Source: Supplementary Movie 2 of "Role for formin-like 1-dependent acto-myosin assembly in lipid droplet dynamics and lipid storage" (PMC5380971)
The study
The authors study lipid droplets, the cell's fat-storage organelles, in human osteosarcoma U2OS cells. They ask whether non-muscle myosin IIa (NMIIa), a force-generating protein that works on actin filaments, has a role at the droplets.

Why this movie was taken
It is an additional live example for following NMIIa around droplets over time. The cells stably express Cherry-tagged NMIIa and were given 200 µM oleic acid overnight, which loads them with droplets; filming was in medium without oleic acid. There is no knockdown or inhibitor. Live confocal microscopy of a small cropped region. Left panel: merge, Cherry-NMIIa red, lipid droplets green. Right panel: grey, apparently the droplet channel alone (judged from matching shapes; the caption does not say). Stated interval 1.72 s; the printed clock runs from 0 to 232 s. Many file frames look repeated, so the step between distinct images may be longer. Scale bar 1 µm. Arrows, where present, are the authors' marks.

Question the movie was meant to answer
Where is NMIIa relative to neighbouring lipid droplets over time, and how do the droplets behave?

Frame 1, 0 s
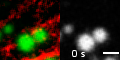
Lipid droplets store the cell's neutral fat as a core of triglyceride and sterol ester, enclosed by a single phospholipid layer and its coat proteins. These U2OS cells, fed oleic acid overnight, have esterified the surplus fatty acid into droplets; in medium without it, droplet behaviour should depend more on contact, transport, fusion, splitting and lipolysis than on fresh loading. NMIIa is a hexameric motor whose bipolar filaments pull antiparallel actin filaments together, and in other settings it builds stress fibres and the cortex and can deform or move membranes. The movie asks whether it also works at droplets.

At the start, two droplets, roughly 1 µm across, lie against each other, with a smaller one apart. The pair's outlines meet but keep a waist, so they are docked or unresolved neighbours rather than one merged droplet; a single frame cannot say whether they are joining, separating or just touching. Cherry-NMIIa is uneven around them: it gathers at one side of the cleft and caps the smaller partner, with weaker spots along its rim. A denser NMIIa band nearby is probably an actomyosin bundle. Overlap at this resolution shows proximity, not binding, and actin is unlabelled, so force here is still a guess.

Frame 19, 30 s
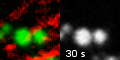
The larger droplet swings around its smaller neighbour while the two stay close, as if tethered or confined together. After roughly 10 s with little movement, it travels about 0.4 µm, turning the pair from oblique to nearly side by side, while the smaller droplet barely shifts. Their centres end only slightly farther apart (about 1.0 to 1.05 µm), but the cleft is a little clearer. That argues against fusion so far and hints at loosening, though a small change in focal depth could also open the cleft. Neither droplet changes size convincingly, so there is no sign of lipid exchange.

The swing carries the larger droplet up against NMIIa that was already there: a strand runs over the smaller droplet's shoulder and ends at the cleft. Signal along the larger droplet's facing rim rises from almost none to strong as it arrives, and the middle of the cleft fills only from about 25 s. So the droplet partly moves into existing NMIIa, with some local gathering likely, and closeness here need not mean recruitment by the contact. A second patch brightens on the smaller droplet's far side. Actomyosin could be pulling or holding the droplets, but microtubule motors, ER contacts or cytoplasmic flow could also turn the pair; motion alone cannot identify the force.

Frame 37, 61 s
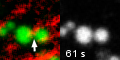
The two larger droplets now hold a stable side-by-side arrangement, so the swing seen earlier has given way to a docked pair. Over about 30 s they shift slightly together, and their centre spacing grows by less than 0.05 µm. The loosening suggested earlier has hardly progressed, and with two distinct outlines and steady sizes there is still no sign of fusion or net lipid transfer.

NMIIa stays in the cleft throughout, changing shape from moment to moment; by the authors' arrow it spans the gap between the facing surfaces, continuous with the strand over the smaller droplet's shoulder. The patch on the smaller droplet's far side weakens, spreads and brightens again, which could reflect filament turnover, movement along the rim or focus. Persistence at the contact fits a local actomyosin link holding the droplets or resisting their separation, but a strand crossing between two surfaces would look similar at this resolution.

The liveliest movement is elsewhere: the two small droplets jump about 0.3 µm together toward the larger one between about 46 and 52 s, while the larger one stays put. They keep their mutual spacing and do not merge. A jump shared by two droplets suggests one pull or push on both, perhaps through a common tether; its source is not visible.

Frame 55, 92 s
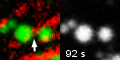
The docked pair now comes apart. The smaller droplet moves away while the larger one stays almost in place, opening a dark gap and adding about 0.25 µm to their centre spacing. Roughly half of this comes in one short step between about 72 and 77 s, with slow widening before and after it. The docking at 61 s was therefore a pause, and the loosening suspected earlier has resumed. Both droplets keep their size and round outline, so this looks like undocking of separate droplets, with no sign of fusion or of one droplet dividing.

NMIIa occupies the gap as it opens, densest at about 67-77 s, and stays there afterwards apart from a brief dip near 88 s. A contracting link should draw the droplets together, so any bridge here is probably yielding, outpulled from elsewhere or being remodelled; NMIIa could also simply fill the new space. A second NMIIa patch on the smaller droplet brightens and shifts along its rim, from the far side to the lower side facing the dense band, and is brightest at 77 s. It then travels with the droplet, which favours association with its surface. Whether NMIIa, microtubule motors or flow drives the separation remains open.

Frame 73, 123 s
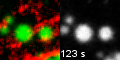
The droplets now hold apart: the separation seen earlier has levelled off, and the larger pair neither drifts much further nor re-docks. Their spacing widens by less than 0.1 µm until about 103 s, then holds or eases back slightly, with both sizes steady.

NMIIa remains in the gap while the droplets stand apart. It spans the space until about 114 s, then thins in the middle and lower part; by 123 s a strand passes over the smaller droplet's shoulder and crosses the upper gap obliquely, reaching toward the larger droplet's facing rim. Because spacing barely changes whether the gap is full or partly cleared, the amount of NMIIa there does not track how far apart the droplets sit. The strand could be sliding, losing filaments or shifting in focus. On the smaller droplet's lower rim the patch dims around 108-114 s, then returns, so that association is dynamic but lasting.

The two small droplets also spread apart slightly, and the upper one moves away from the large droplet, quickly after 118 s. NMIIa lies between them and brightens on the upper one at about that time. It is present at another separation, without showing that it pulls.

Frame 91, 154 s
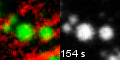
The main pair stays undocked, and the droplets settle into small, local movements. Spacing eases back by about 0.05 µm, while sizes and round outlines hold, so the earlier separation is maintained without re-docking or detectable lipid transfer. The two small droplets spread slightly further until about 134 s, then close up by roughly 0.1 µm and drift toward the large one, remaining separate. Moving as a group, they may share a tether or local flow.

NMIIa keeps rearranging around this nearly static pair. It touches the large droplet's facing rim intermittently, persists on the smaller droplet's lower rim, and in the middle of the gap brightens and dims from one image to the next without leaving. On average the mid-gap signal is lower than while the droplets were parting. A cluster beneath the large droplet, present since early in the movie, now lies closer to its surface; at 154 s it looks more spread and dimmer. Total signal around it falls only slightly, so redistribution or focus is more likely than filament disassembly. Since these changes bring little droplet movement, NMIIa probably samples or confines droplet surfaces here, or its forces are balanced; its presence alone does not predict motion.

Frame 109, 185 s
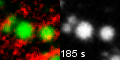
The undocked pair loosens a little further. Spacing is steady until about 165 s, then widens gradually by roughly 0.1 µm as the two droplets shift slightly in opposite directions, with no abrupt step like the one at 72-77 s. Outlines and sizes hold, so there is still no sign of fusion or net lipid transfer.

NMIIa on the smaller droplet's lower rim strengthens modestly, fluctuates in shape, and is a compact focus by 185 s. This continues the association that shifted to the lower rim at about 62-77 s, so it has now lasted more than 100 s through both fast and slow movement of the droplet. It is probably a local filament assembly held near the surface, though whether the same filaments stay cannot be told. The focus faces the dense band, so a pull from that side is possible, but the drift is too small to show it.

Elsewhere NMIIa is less stable: gap patches come and go, bright at about 175-181 s and weak at 185 s, and the strand above the smaller droplet fragments. The cluster beneath the large droplet regains its brightness by 159 s, so its dimming was brief. The two small droplets stay paired, with NMIIa along their outer side.

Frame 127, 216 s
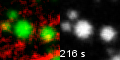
The two small droplets now come apart, repeating on a smaller scale what the main pair did earlier. They stay close until about 190 s. Within the next 5-6 s their spacing grows by roughly 0.2 µm, mostly because the upper one moves away, and it then holds. The abruptness suggests a contact or tether gave way, or a brief pull or push acted. Both outlines persist, so they had docked without fusing.

NMIIa shared by the pair reaches the upper droplet at 190 s, but this signal is largely gone by 196 s. It remains beside the lower droplet, forming a compact outer focus at 211 s. NMIIa is therefore present around the time of separation, but whether it pulls, yields or is remodelled afterwards remains unresolved.

The main pair widens gradually by about 0.15 µm. Gap NMIIa flickers, present at about 201 and 211 s and weak at 206 s, while the widening continues. The lower-rim patch on the smaller droplet persists, whereas a patch over the large droplet's shoulder appears around 206-211 s and fades, so some assemblies last far longer than others. NMIIa signal across the whole field falls by about a quarter here, through bleaching, focus or redistribution, so dimming at a droplet need not mean local loss.

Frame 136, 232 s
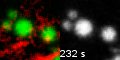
The small droplets come back toward each other, so their separation at about 190-196 s was reversible. By 221 s they are roughly 0.2 µm closer and almost touching, with NMIIa along their shared side; they then part again by about 0.1 µm and end a little closer than at 216 s, still as two droplets. This weakens the earlier idea that a tether simply gave way: a flexible link, confinement or fluctuating forces could explain both moves.

The main pair drifts apart by little more than 0.05 µm, without a step. NMIIa forms a thin, patchy bridge across the gap at 221-223 s, little stronger than the signal just before it, and the droplets do not draw together; by 227 s it has weakened, leaving signal on the smaller droplet's upper shoulder. NMIIa across the field is now about 40% below its peak near 165 s, so late weakening is only partly local. Even so, the lower-rim patch persists, more than 150 s after it settled there.

Over the movie, NMIIa repeatedly occupies droplet surfaces and contacts while droplets dock and undock without visible fusion. That fits a dynamic local association, but without perturbing NMIIa, its mechanical role remains untested here.

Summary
Lipid droplets store neutral fat behind a phospholipid monolayer and behave here as mobile, separable bodies. Between 0 and 30 s the larger droplet swings around its smaller neighbour, and at 61 s they lie side by side with NMIIa in the cleft. They then undock, about half of the early separation coming in a short step at about 72-77 s. They hold at about 1.3-1.4 µm from roughly 98 to 165 s, then drift farther apart until 232 s. Centre spacing grows from about 1.0 to 1.6 µm while sizes and outlines hold, so there is no visible fusion, fission or net lipid transfer. Two small droplets nearby jump toward the large one at about 46-52 s, part at about 190-196 s, and partly return.

NMIIa gathers in the cleft as a strand from over the smaller droplet's shoulder meets the larger droplet. It is strongest around undocking, stays in the gap until about 114 s, then becomes weaker and fluctuates. A patch on the smaller droplet's lower rim lasts from about 62-77 s to the end. NMIIa filaments can pull on actin, so local actomyosin could hold, move or separate droplets. Microtubule motors, ER tethers and flow remain alternatives.

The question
Partly answered. The movie is clear on position: NMIIa lies at one side of the cleft at 0 s, spans it at the authors' arrow at 61 s, and still crosses the upper gap at 123 s. It also keeps to the smaller droplet's lower rim, except for brief dimming, while that droplet moves. Droplet behaviour is clear too: neighbours that were touching, or too close to resolve, separate without fusing. NMIIa's presence at the contact before the step at 72-77 s is consistent with a role in separation. It is not proof: gap signal and spacing do not rise and fall together, the strand was partly there before the contact turned into it, resolution cannot show binding, actin is unlabelled, and nothing was perturbed. In the study's own knockdown movie, droplets rearrange less without NMIIa than in the control, but that compares one region each. In HeLa cells, the NMIIa heavy chain MYH9 is recruited to droplets with ARP3's help (PMC9368945), which supports a real association.

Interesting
1. NMIIa favours particular surfaces. The smaller droplet's rim carries about twice or more the signal of its larger partner's, especially on the lower side. The patch moved there from the far side around the time of undocking and then followed the droplet. Coat proteins, local actin or closeness to the dense band could explain this. I am fairly sure of the asymmetry, unsure of the cause. Test: co-image actin and perilipins in three dimensions across many droplets.

2. The large droplet and its two small neighbours move together by about 0.3 µm between 123 and 232 s, while the partner moves about 0.2 µm in a different direction, which argues against stage drift. A shared tether or flow may carry them. Moderate confidence. Test: track droplets with ER and microtubules labelled, then add nocodazole or an actin drug.

3. Droplets move apart both in steps (72-77 s, about 190-196 s) and by slow drift, suggesting tether release or brief force followed by relaxation. Low confidence, from two steps, one partly reversed, with a new image only about every 5 s. In the study's fast GFP-NMIIa movie a droplet leaves its neighbour within about 2 s, so steps here may be briefer than they look. Test: faster imaging and step statistics with and without NMIIa knockdown or blebbistatin, using a photostable form to avoid blue-light damage.

